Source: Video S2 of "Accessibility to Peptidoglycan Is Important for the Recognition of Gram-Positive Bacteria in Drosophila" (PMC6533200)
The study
The authors compare Staphylococcus aureus and Bacillus subtilis with ΔtagO mutants of each, which lack wall teichoic acids (polymers that cover cell wall peptidoglycan), and test how fly peptidoglycan receptors and immune defences respond.

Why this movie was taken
To watch primary macrophages (hemocytes) bled from third-instar Moesin-GFP larvae together with bacteria ex vivo, in Schneider's medium with serum. Green is Moesin-GFP in the hemocytes (generally a marker of cortical actin); magenta is presumably the bacteria, which were pre-stained with DAPI. Six clips follow one another, in this order (playback time): S. aureus (to 1:11), S. aureus ΔtagO (1:12-2:13), B. subtilis (2:14-3:23), B. subtilis ΔtagO (about 3:24-4:34), medium without bacteria (4:35-5:44), heat-killed S. aureus (5:45-6:56). Each change of clip is a new field, not a continuation. Methods state imaging at 25°C every 3 min for 18 h; whether every clip covers the full 18 h is unsure. No clock is visible in the first and last frames. Scale bar 15 µm.

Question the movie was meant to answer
How do hemocytes and bacteria look and behave over time in each condition, and do the conditions differ?

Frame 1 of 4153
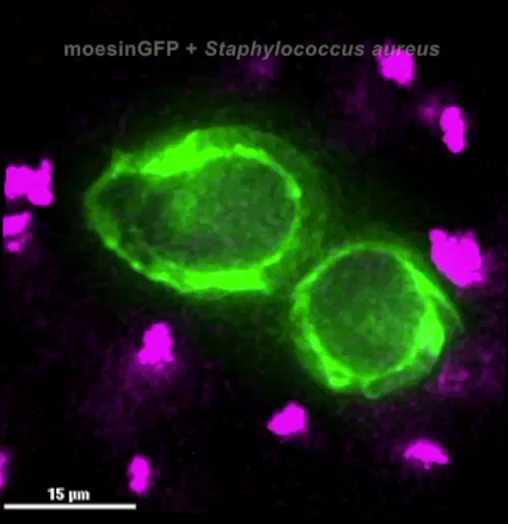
Two larval hemocytes, the phagocytes that patrol fly blood, share the medium with wild-type *S. aureus* and have not visibly engulfed any yet. Hemocytes recognise microbes through surface receptors, then remodel cortical actin into ruffles and cups that enclose the prey and deliver it to acidifying, degradative phagosomes. Peptidoglycan also triggers humoral immunity through circulating and membrane receptors, and in Gram-positive bacteria wall teichoic acids can hide it. The experiment compares bacteria with and without that cover, and asks whether the encounter ends with hemocytes clearing bacteria or with bacteria outgrowing or harming hemocytes.

For now both hemocytes look intact. Moesin-GFP traces a continuous cortex around a dimmer interior, roughly 17 to 24 µm across. It thickens into patches on opposite flanks of the larger cell and along one side of the rounder one, probably folded ruffles or lamellae of cells attaching to the dish. None of these patches clearly encloses a bacterium, so they need not be phagocytic cups.

The presumed DAPI-stained bacteria lie outside the cells in groups about 3 to 6 µm wide. A single coccus is about 1 µm, so these are clusters, as expected for a staphylococcus. One lies close to the rounder hemocyte, but a single plane cannot establish binding.

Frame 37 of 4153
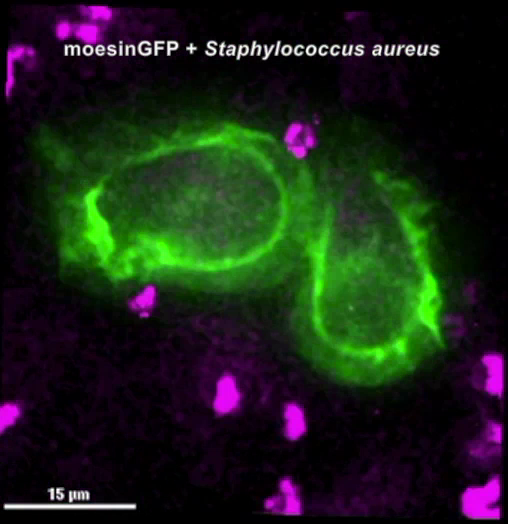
The hemocytes are still reshaping their cortex without visibly taking up *S. aureus*. The rounder cell stretches into a pear shape, and its Moesin-GFP cortex becomes faint or discontinuous at the narrowing end, where it has probably loosened for a protrusion or left the focal plane. The larger cell extends folds from one end, partly retracts them, then gathers dense cortex there again. Because these thickenings shift with no bacterium inside them, they fit ruffles better than phagocytic cups. Actin assembly and myosin contraction probably drive them, with Moesin tethering actin to the membrane. The dim skirt around the rounder cell's broad end is probably a thin, spread lamella.

The bacterial clusters change position and shape between views, so most are probably drifting rather than attached. One about 7 µm across touches the rounder hemocyte midway but is later gone from that site, with no comparable mass inside the cell. That contact did not lead to visible capture, although this alone does not show that wall teichoic acids prevented recognition.

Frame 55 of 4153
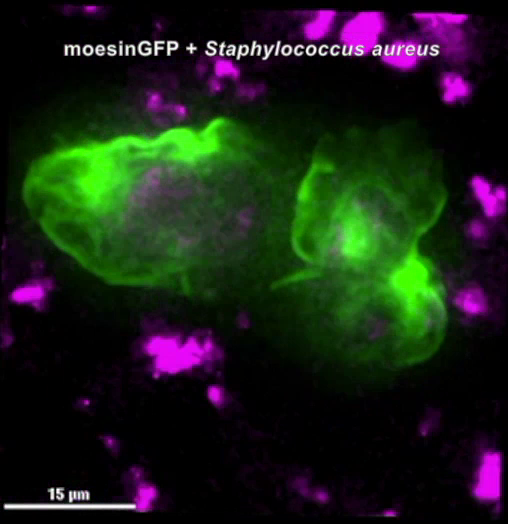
Both hemocytes change from rounded bodies with a sharp cortical rim to flatter, ruffled cells, then gather Moesin into a few dense folds, probably by spreading and then contracting locally. Both rims are lost together, so a focus shift toward the dish may contribute. The larger cell shows a scalloped margin before a thick fold forms along one flank. The other cell builds a dense patch on its side, and its body then narrows beside it into two lobes. Myosin contraction or folding probably explains that waist; a division furrow is possible but unsupported so far.

*S. aureus* clusters briefly overlie the edge of the larger hemocyte and one end of its neighbour, then are gone from both places. No cup closes around them, so they probably passed above the cells or detached, although uptake out of focus remains possible. The faint, diffuse DAPI-channel signal inside the cells could be dye in nuclei or blurred bacteria, and is not evidence of phagosomes.

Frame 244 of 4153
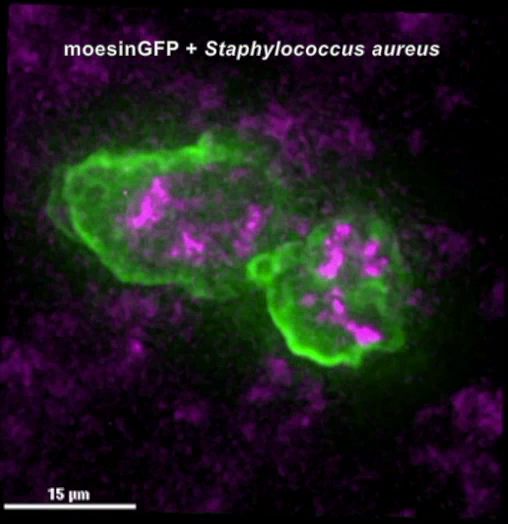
Both hemocytes now appear to hold *S. aureus*: several DAPI-channel clumps, about 1 to 5 µm, sharpen inside each Moesin-GFP outline, most strongly in the smaller cell. Multiple separate clumps fit bacteria in phagosomes better than one stained nucleus. In the larger cell they emerge where faint signal already lay, so that signal may have been earlier uptake out of focus. No cup was seen closing, and refocusing, dye accumulation or display rescaling could also brighten them.

Outside, the bright clusters give way to a dim, grainy haze. This probably reflects bacterial growth, with each division diluting the pre-loaded dye, though bleaching or released dye could look similar. Clearance by two cells alone is therefore not shown.

The smaller hemocyte loses its waist and rounds into one compact body without dividing, which favours contraction or folding. It approaches its neighbour and raises a roughly 3 µm Moesin-rimmed ring. The ring's empty centre suggests a bleb, or a ruffle closing around fluid.

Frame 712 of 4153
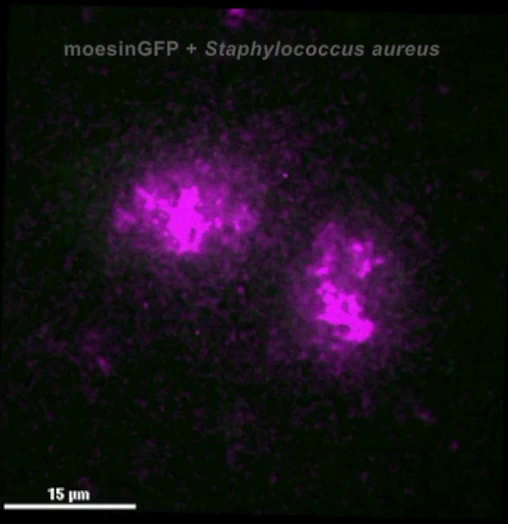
Both hemocytes have probably died. The larger cell loses nearly all its Moesin-GFP first, while a faint rim lingers in the smaller one and then vanishes too. Neither cortex returns, although the DAPI-channel clumps stay sharp, so focus drift is unlikely. Staggered loss also argues against bleaching alone. A ruptured membrane and collapsing cortex would release or degrade the reporter; acidification by growing *S. aureus* could quench GFP instead.

The clumps initially keep their arrangement after the cortex disappears, which supports their having been held in the cells. The larger cell's clumps then give way to a central mass inside a diffuse halo, and later the smaller cell's lower clumps enlarge and brighten. Bacteria may be multiplying in the remains, but growth alone should dilute pre-loaded dye. Free DAPI binding exposed host or bacterial DNA could explain the rising signal.

The outside haze fades meanwhile, so it is weak evidence for bacterial growth. Uptake, if it occurred, did not visibly end in clearance.

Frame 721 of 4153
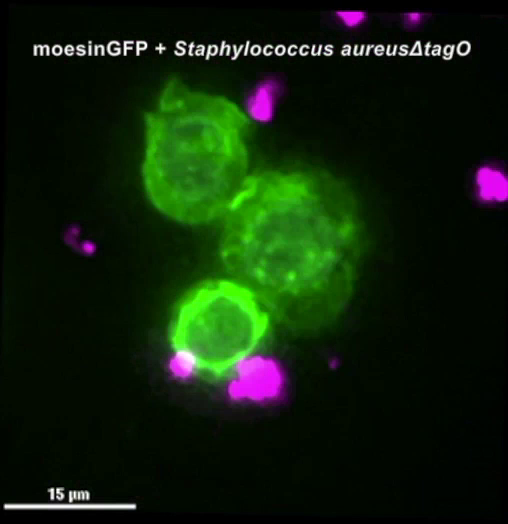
A new field begins: three living hemocytes meet *S. aureus* ΔtagO, so these cells are not survivors of the previous culture. Without TagO, the first enzyme of wall teichoic acid synthesis, the peptidoglycan is known to be more accessible to host receptors, which could aid recognition. The mutation also disturbs cell division and separation, so differences in clumping or growth need not reflect immunity.

The smallest hemocyte, about 11 µm across, has a thick, continuous Moesin cortex and already touches two clusters, about 3 and 6 µm wide. The smaller one overlaps its rim, but no Moesin-lined cup surrounds either, so this is contact, possibly binding, rather than uptake. The middle cell is flatter, with a dim skirt and scattered Moesin foci, probably ruffles or adhesion-related actin in a spreading cell. The third raises pointed folds away from its neighbours. None contains clear DAPI-channel clumps, giving a baseline for judging later uptake.

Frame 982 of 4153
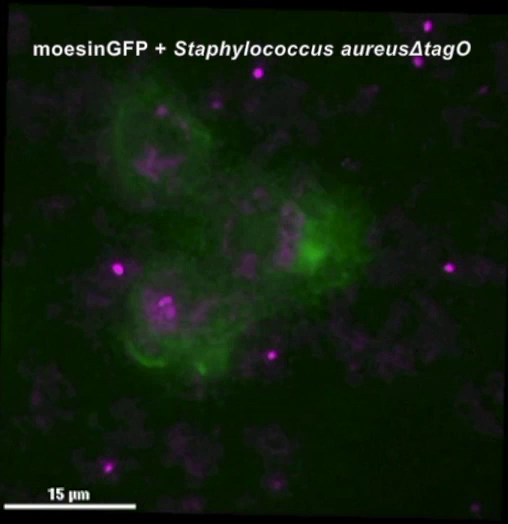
The hemocytes probably take up *S. aureus* ΔtagO early, then become immobile and lose their cortex. The smallest cell soon holds a two-lobed DAPI-channel cluster about 3 µm wide inside its thick Moesin ring, where there was none before. It shifts about within the ring, shrinks to about 1.6 µm, and the cell later holds a clump of short bars. This fits phagosomal bacteria being broken up or losing dye, although no cup is seen closing and a cluster lying above the cell could look similar. The uppermost cell also gains a small spot inside its ring early on, but it fades. Meanwhile settling aggregates crowd the cell edges and the gaps between the three cells. Fainter clumps later appear in both larger cells, in the middle one around a round, unstained area, possibly the nucleus.

The middle and smallest cells first gather Moesin into dense patches, probably contracted or ruffled cortex, and the smallest then flattens into a broader, ruffled cell. Their outlines then barely change, and all three cells dim together, slowly and then faster. Arrest before dimming suggests injury or death, but such closely shared dimming also allows bleaching, acidification or focus loss.

Outside, ΔtagO forms many irregular aggregates that then dim, consistent with growth diluting dye, though settling and bleaching could contribute. Better recognition is not shown: both strains apparently enter cells without visible clearance.

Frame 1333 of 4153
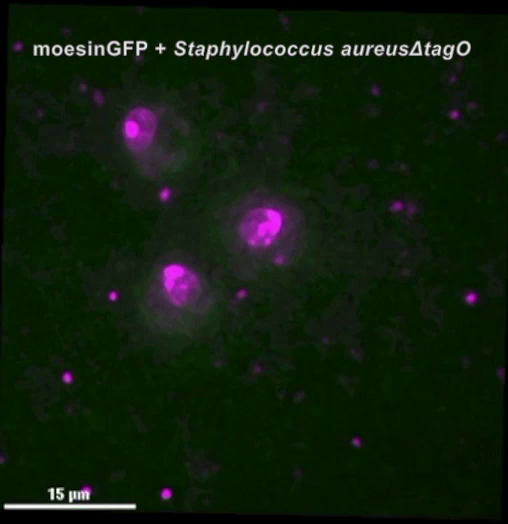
All three hemocytes have probably died: Moesin-GFP disappears from their cortex, and compact bodies about 5 µm wide then light up strongly in the DAPI channel. These are probably nuclei whose DNA became accessible to free dye as the membranes failed. In the middle cell, the body fills the round area that had excluded signal. The order is the same in every cell: cortical signal has fallen to almost nothing in all three before any nucleus stains, then the middle, smallest and third nuclei light up in turn, each almost at once. Cortical loss therefore precedes full permeability. Because the three cortices fade in step but the nuclei stain one by one, the fading may have a shared cause, such as acidified medium quenching GFP, as well as failing actin. Focus loss is unlikely, since the internal clumps stay sharp, and bleaching alone would be expected to slow down rather than speed up.

The nuclei then fade unevenly without fragmenting, leaving one bright domain, possibly AT-rich heterochromatin, which binds DAPI strongly. Bleaching or DNA loss could cause the fading. Unfragmented nuclei favour lytic death over classic apoptosis, but its trigger is unproven.

ΔtagO bacteria remain outside as faint haze and drifting bright spots, so clearance is not evident. The late masses in the wild-type clip look different: they were about 6 to 8 µm wide, lobed and granular, and brightened gradually, so a stained nucleus alone does not explain them well.

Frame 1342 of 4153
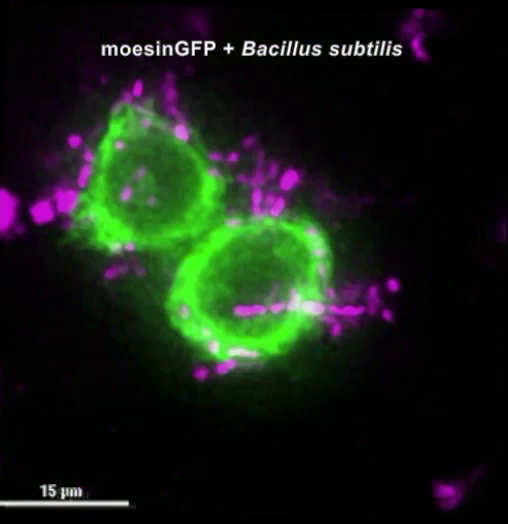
A new culture begins: two living hemocytes, about 17 and 19 µm across, are beset by wild-type *B. subtilis*, with many more bacteria at their edges than in either *S. aureus* clip at its start. This rod grows in chains and carries DAP-type peptidoglycan, which in flies mainly activates the Imd pathway, whereas the Lys-type of *S. aureus* mainly activates Toll.

Both cells keep a thick, continuous Moesin cortex. The lower cell's pointed end, where a bundle of rods lay, rounds up as the bundle disappears, and the upper cell's margin becomes angular beside other rods. Bacteria therefore rearrange quickly, by drift or swimming, rather than staying bound. A segmented chain about 15 µm long now crosses the lower cell's rim, roughly half of it over the interior. It may be partly engulfed, but could simply lie above or below. Spots about 1 µm wide inside the upper cell persist and may be earlier uptake, still unproven.

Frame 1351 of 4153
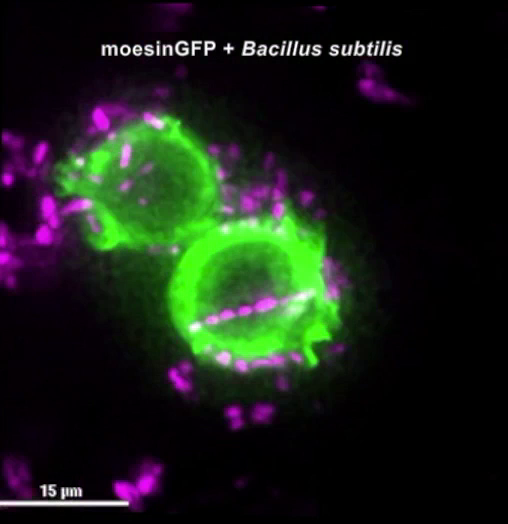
The lower hemocyte is probably drawing the *B. subtilis* chain inside, the strongest sign of engulfment so far in this movie. The chain keeps its length of about 15 µm but has slid inward by roughly 5 µm and tilted, so a chain that had projected from the cell now spans it from cortex to cortex. Its Moesin cortex has thickened, and spiky folds appear on the flank where the chain had projected, which fits actin-driven ruffles pulling in long prey. A chain drifting across the cell's top could look similar, since no closed cup is visible.

The upper hemocyte loses its pointed end and extends ruffled lobes toward the nearby bacteria. A rod lies end-on in the notch between two lobes, possibly an early phagocytic cup. Another rod, nearly 3 µm long, now lies within the cell's outline, while fainter short rods persist deeper inside, strengthening the case for earlier uptake. Wall teichoic acids therefore do not seem to prevent capture here, although many rods remain outside.

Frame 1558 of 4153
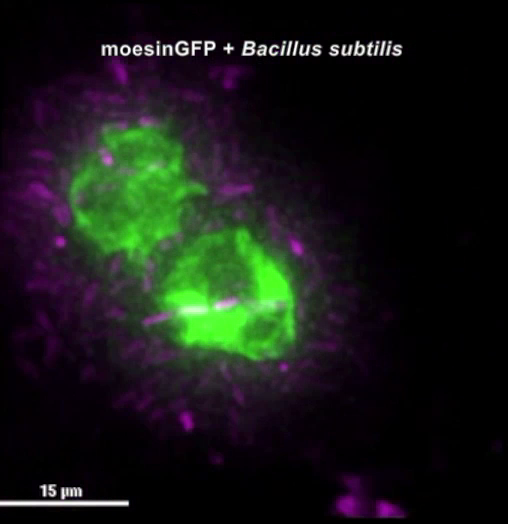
The lower hemocyte seems to stall with the *B. subtilis* chain only partly enclosed. It first remodels quickly: its round Moesin cortex becomes angular, with dense signal massed along much of the chain, and a thin-walled lobe bulges beside it, possibly a bleb or ruffle. After that the chain stays put, about 16 µm long, with one end projecting opposite the flank where it first stuck out. This weakens my earlier reading of complete inward uptake and suggests frustrated phagocytosis, though a chain pinned across the surface remains possible.

The upper hemocyte replaces its bright rim with more even Moesin and a few short spikes, probably by flattening. Both cells then barely change, so actin remodelling has largely stopped. Their Moesin persists, so death is not shown.

Outside, bright rods and clumps give way to a halo of many dimmer rods around the cells, fitting growth that dilutes the dye. The chain's segments neither lengthen nor divide once the cells become still, so its bacteria are probably arrested or dead, but not visibly digested.

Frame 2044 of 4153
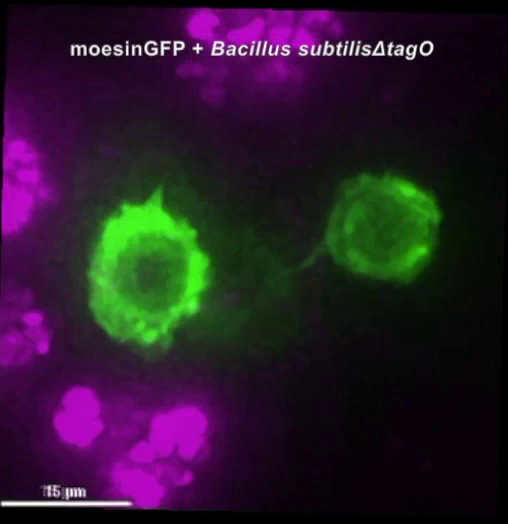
The wild-type *B. subtilis* culture ends in a standoff: the lower hemocyte neither encloses nor visibly digests the chain, and its angular Moesin mass stays locked around it. The chain itself gives way at its joints. One middle rod pivots from roughly in line to about 35° across the chain and its neighbours tilt the other way, leaving a zigzag of four dimming rods that each stay about 3 to 4 µm long. Slow cell contraction or weakened links between dead bacteria could bend it; its rods do not grow. The upper hemocyte also keeps its cargo: a rod about 2.5 µm long and a dimmer row beside it stay in place within its outline to the end, which favours retained or tightly bound bacteria without visible digestion.

Both hemocytes keep their outlines while Moesin-GFP slowly dims and the upper cell's folds blur, probably through bleaching or declining actin tension. Neither nucleus lights up with DAPI as in *S. aureus* ΔtagO, so death is not shown. The outside rods thin out and gather into clumps rather than becoming denser, weakening my growth reading.

A new culture then brings two living hemocytes together with *B. subtilis* ΔtagO. The bacteria are swollen, rounded bodies about 2 to 4 µm wide in large aggregates instead of rods, matching the known need for teichoic acids to maintain rod shape [PMC13270295]. Such bulky prey could itself alter uptake, apart from peptidoglycan exposure. The nearest aggregates lie about 5 µm from the spiky hemocyte, and its neighbour extends a thin process, possibly a filopodium or retraction fibre. Neither contains clear bacteria yet.

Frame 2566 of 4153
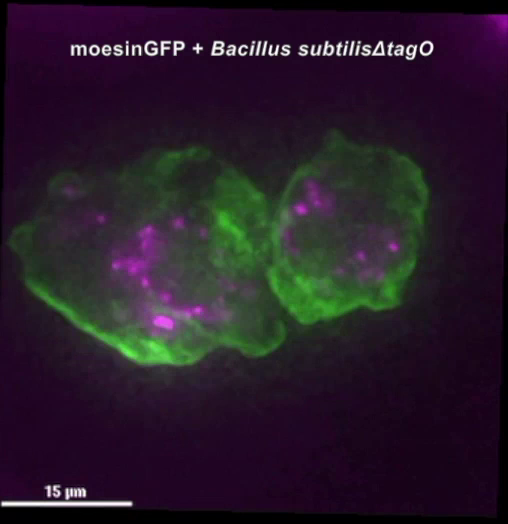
The hemocytes stay active and probably load small DAPI-positive cargo, but lasting uptake of the swollen *B. subtilis* ΔtagO cells is not seen. Both first flatten: the spiky cell loses its thick Moesin ring and spreads from about 14 by 18 µm to roughly 32 by 25 µm, while its neighbour enlarges less. Dense folds keep shifting between flanks and the cells repeatedly meet and part, so their actin is still remodelling rather than arrested as with wild-type *B. subtilis*.

Aggregates touch the neighbouring cell early, and it reaches thin processes toward one of them, then withdraws. The closest approach to a cup comes in the larger cell: after a few single bacteria drift up to its edge, one body about 1.5 to 2 µm wide sits inside a dense Moesin fold, then vanishes as the fold flattens. Later, similar bodies appear at its margin and within its outline, some only briefly. They may be whole bacteria gripped and released, or passing above.

Faint internal spots appear midway, then multiply and brighten in both cells together around darker areas, probably nuclei that still exclude dye. Most are about 1 µm or less, smaller than the bacteria outside, which suggests fragments or dye in phagosomes and lysosomes. Few aggregates remain in view at the end, which fits drift better than clearance. Gradual dye accumulation could also explain some clumps I read as *S. aureus*; the bacteria-free clip should help test this.

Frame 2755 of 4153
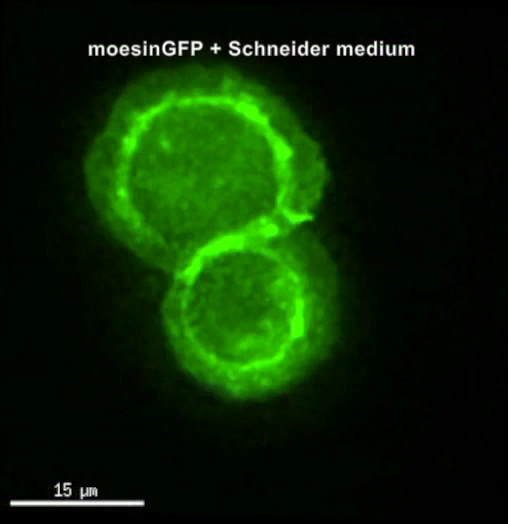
The hemocytes with *B. subtilis* ΔtagO stay alive and motile to the end of their clip. Broad Moesin-rich lamellae and folds form on changing sides, the pair meets and separates, and one cell stretches into a polarised shape with a lobe at its narrow end. The small DAPI-positive spots travel with each cell through these shape changes, which favours internal cargo over bacteria lying above. The nuclei still exclude dye, so the membranes are probably intact. Aggregates return outside, arguing against clearance. A group of bright bodies about 1.5 to 2 µm wide briefly overlies the larger cell and then lies mostly in the gap between the two cells, so whole bacteria can pass over a cell without being taken up. Late on, two similar bodies lie within the stretched cell's narrow waist and stay there for the rest of the clip; this may be whole-cell uptake, but no cup is visible and the earlier pass-over weakens that reading.

A new culture without bacteria then shows two touching hemocytes, each with a thick Moesin ring inside a thin skirt up to about 4 µm wide. Rings and spreading lamellae therefore need no bacterial trigger. Without visible DAPI-channel signal, and probably without added dye, this clip cannot test dye accumulation as I had hoped.

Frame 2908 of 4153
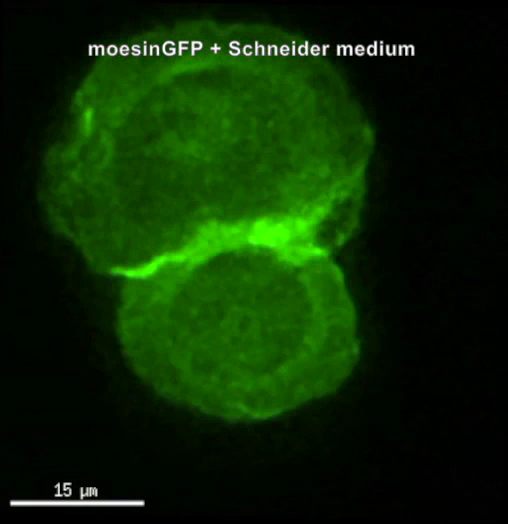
Without bacteria, both hemocytes first keep reshaping their cortex, then flatten, probably as adhesion and actin-driven lamellae spread them over the dish. At first the dense Moesin patches shift from flank to flank while the larger cell narrows slightly to about 25 µm. Its flank then ruffles and both cells widen, reaching about 38 and 27 µm. As they spread, their thick rings dissolve into thin, dim sheets, a change in shape and Moesin distribution that need not mean death.

The shared border behaves differently: contact loosens midway, then a dense Moesin band lengthens along it to roughly 24 µm. Adhesion, overlapping membranes or ruffles piling up where the two spreading cells meet could explain it.

During ruffling, the larger cell raises a ring about 3 µm wide, which supports reading the similar empty ring in the *S. aureus* clip as a fold or bleb. The spreading also resembles that with *B. subtilis* ΔtagO, so it cannot be credited to bacterial recognition.

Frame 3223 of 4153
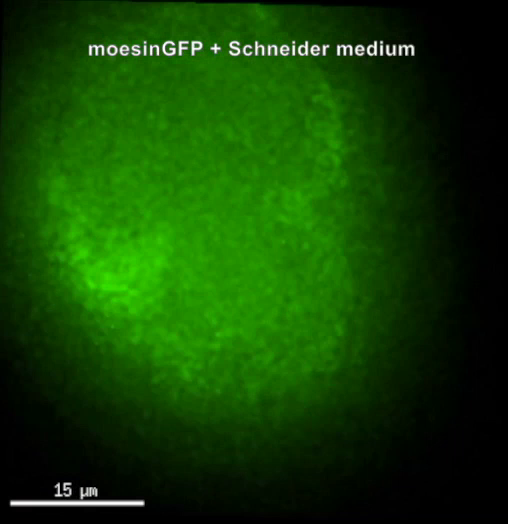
Without bacteria, the hemocytes stay alive and keep remodelling their cortex after spreading, which again shows that ruffling needs no microbial trigger. The larger cell gathers Moesin into a fold roughly 30 µm long that wraps its free flank and meets the shared border. The fold then largely dissolves, while its neighbour later raises a shorter one. Probably actin-driven sheets lift and fold back, or myosin contracts them, before they flatten again. In the larger cell, a lamella about 6 µm wide becomes distinct around a darker oval, probably the thicker, less Moesin-rich cell body.

The band at the shared border varies in length and dims, but outlasts the free-edge folds. Late on the pair changes quickly: the smaller cell's thick rim returns, it pushes out a lobe and shows a small ring, the border band thickens again, and Moesin-GFP brightens by more than half across both cells. They are probably contracting and thickening, although a change of focal plane could add brightness. A band that fades and rebuilds fits contact-linked actin or overlapping membrane; a true junction is not shown.

Finally both outlines and the border blur together into one broad, grainy glow. Sudden focus loss best explains this, so it shows neither fusion nor death.

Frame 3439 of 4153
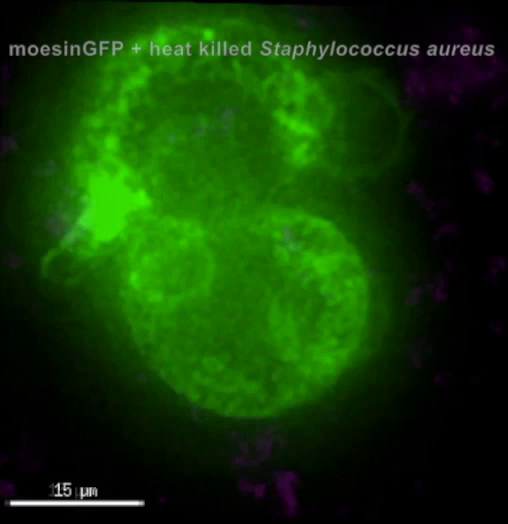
Without bacteria, the hemocytes remain separate, and the larger one keeps contracting and folding to the end of their clip. When focus returns, both have changed form: the flat skirts, the dark cell body and the thick folds are gone, and each cell has a thin, smooth, continuous Moesin cortex and a distinct border with its neighbour. This confirms that the earlier blur was neither fusion nor death. The cells have probably rounded up or lost spread adhesions, although a higher focal plane could look similar. Focus fails again, and meanwhile dense Moesin gathers at one end of the border. Once sharp, the larger cell has folded its margin around a darker interior and holds a mass about 7 by 10 µm, probably contracted, piled-up cortex. From it a looped process, possibly a membrane fold or retraction fibre, reaches out and then shortens slightly. The smaller cell stays smooth and round, raising no folds in the sharp views, with only a thin edge at the contact, so the lost border band now looks more like movable folds than a stable junction.

The culture with heat-killed *S. aureus*, which cannot grow or secrete new toxins, is fading in over this one. Apparent bacteria on cells, and the new ring about 9 µm wide, therefore cannot yet be read as contact or uptake.

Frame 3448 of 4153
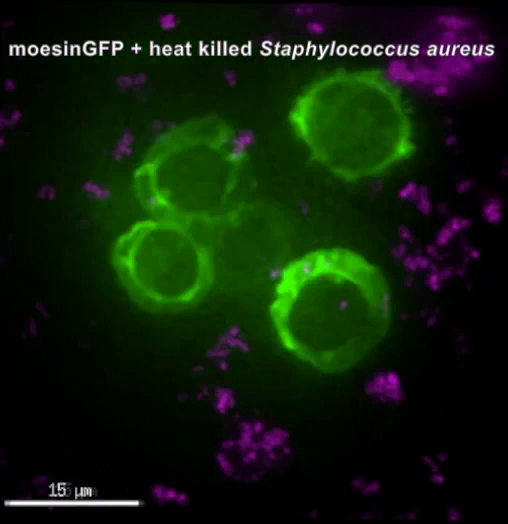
A new culture is now fully in view: four distinct hemocytes, about 11 to 13 µm across, meet heat-killed *S. aureus*, with a dim fifth cell probably lying between them. Each keeps a Moesin cortex around a dark interior, and one bears short spikes, so all four look alive. The 9 µm ring in my last note is simply the inner cortex of one of these cells, inside a thin skirt.

Contact is already common. A cluster about 3 µm wide sits where one hemocyte's folded margin is interrupted, with Moesin beside it, possibly an early phagocytic cup. Another hemocyte has massed Moesin into a broad ruffled crescent dotted with spots about 1 µm wide, the size of single cocci, and one more spot overlies its interior. These may be bound or freshly engulfed, but could lie above the cell.

Because these bacteria cannot divide, any later dye dimming here cannot be growth, which makes this clip a useful check on my dilution readings.

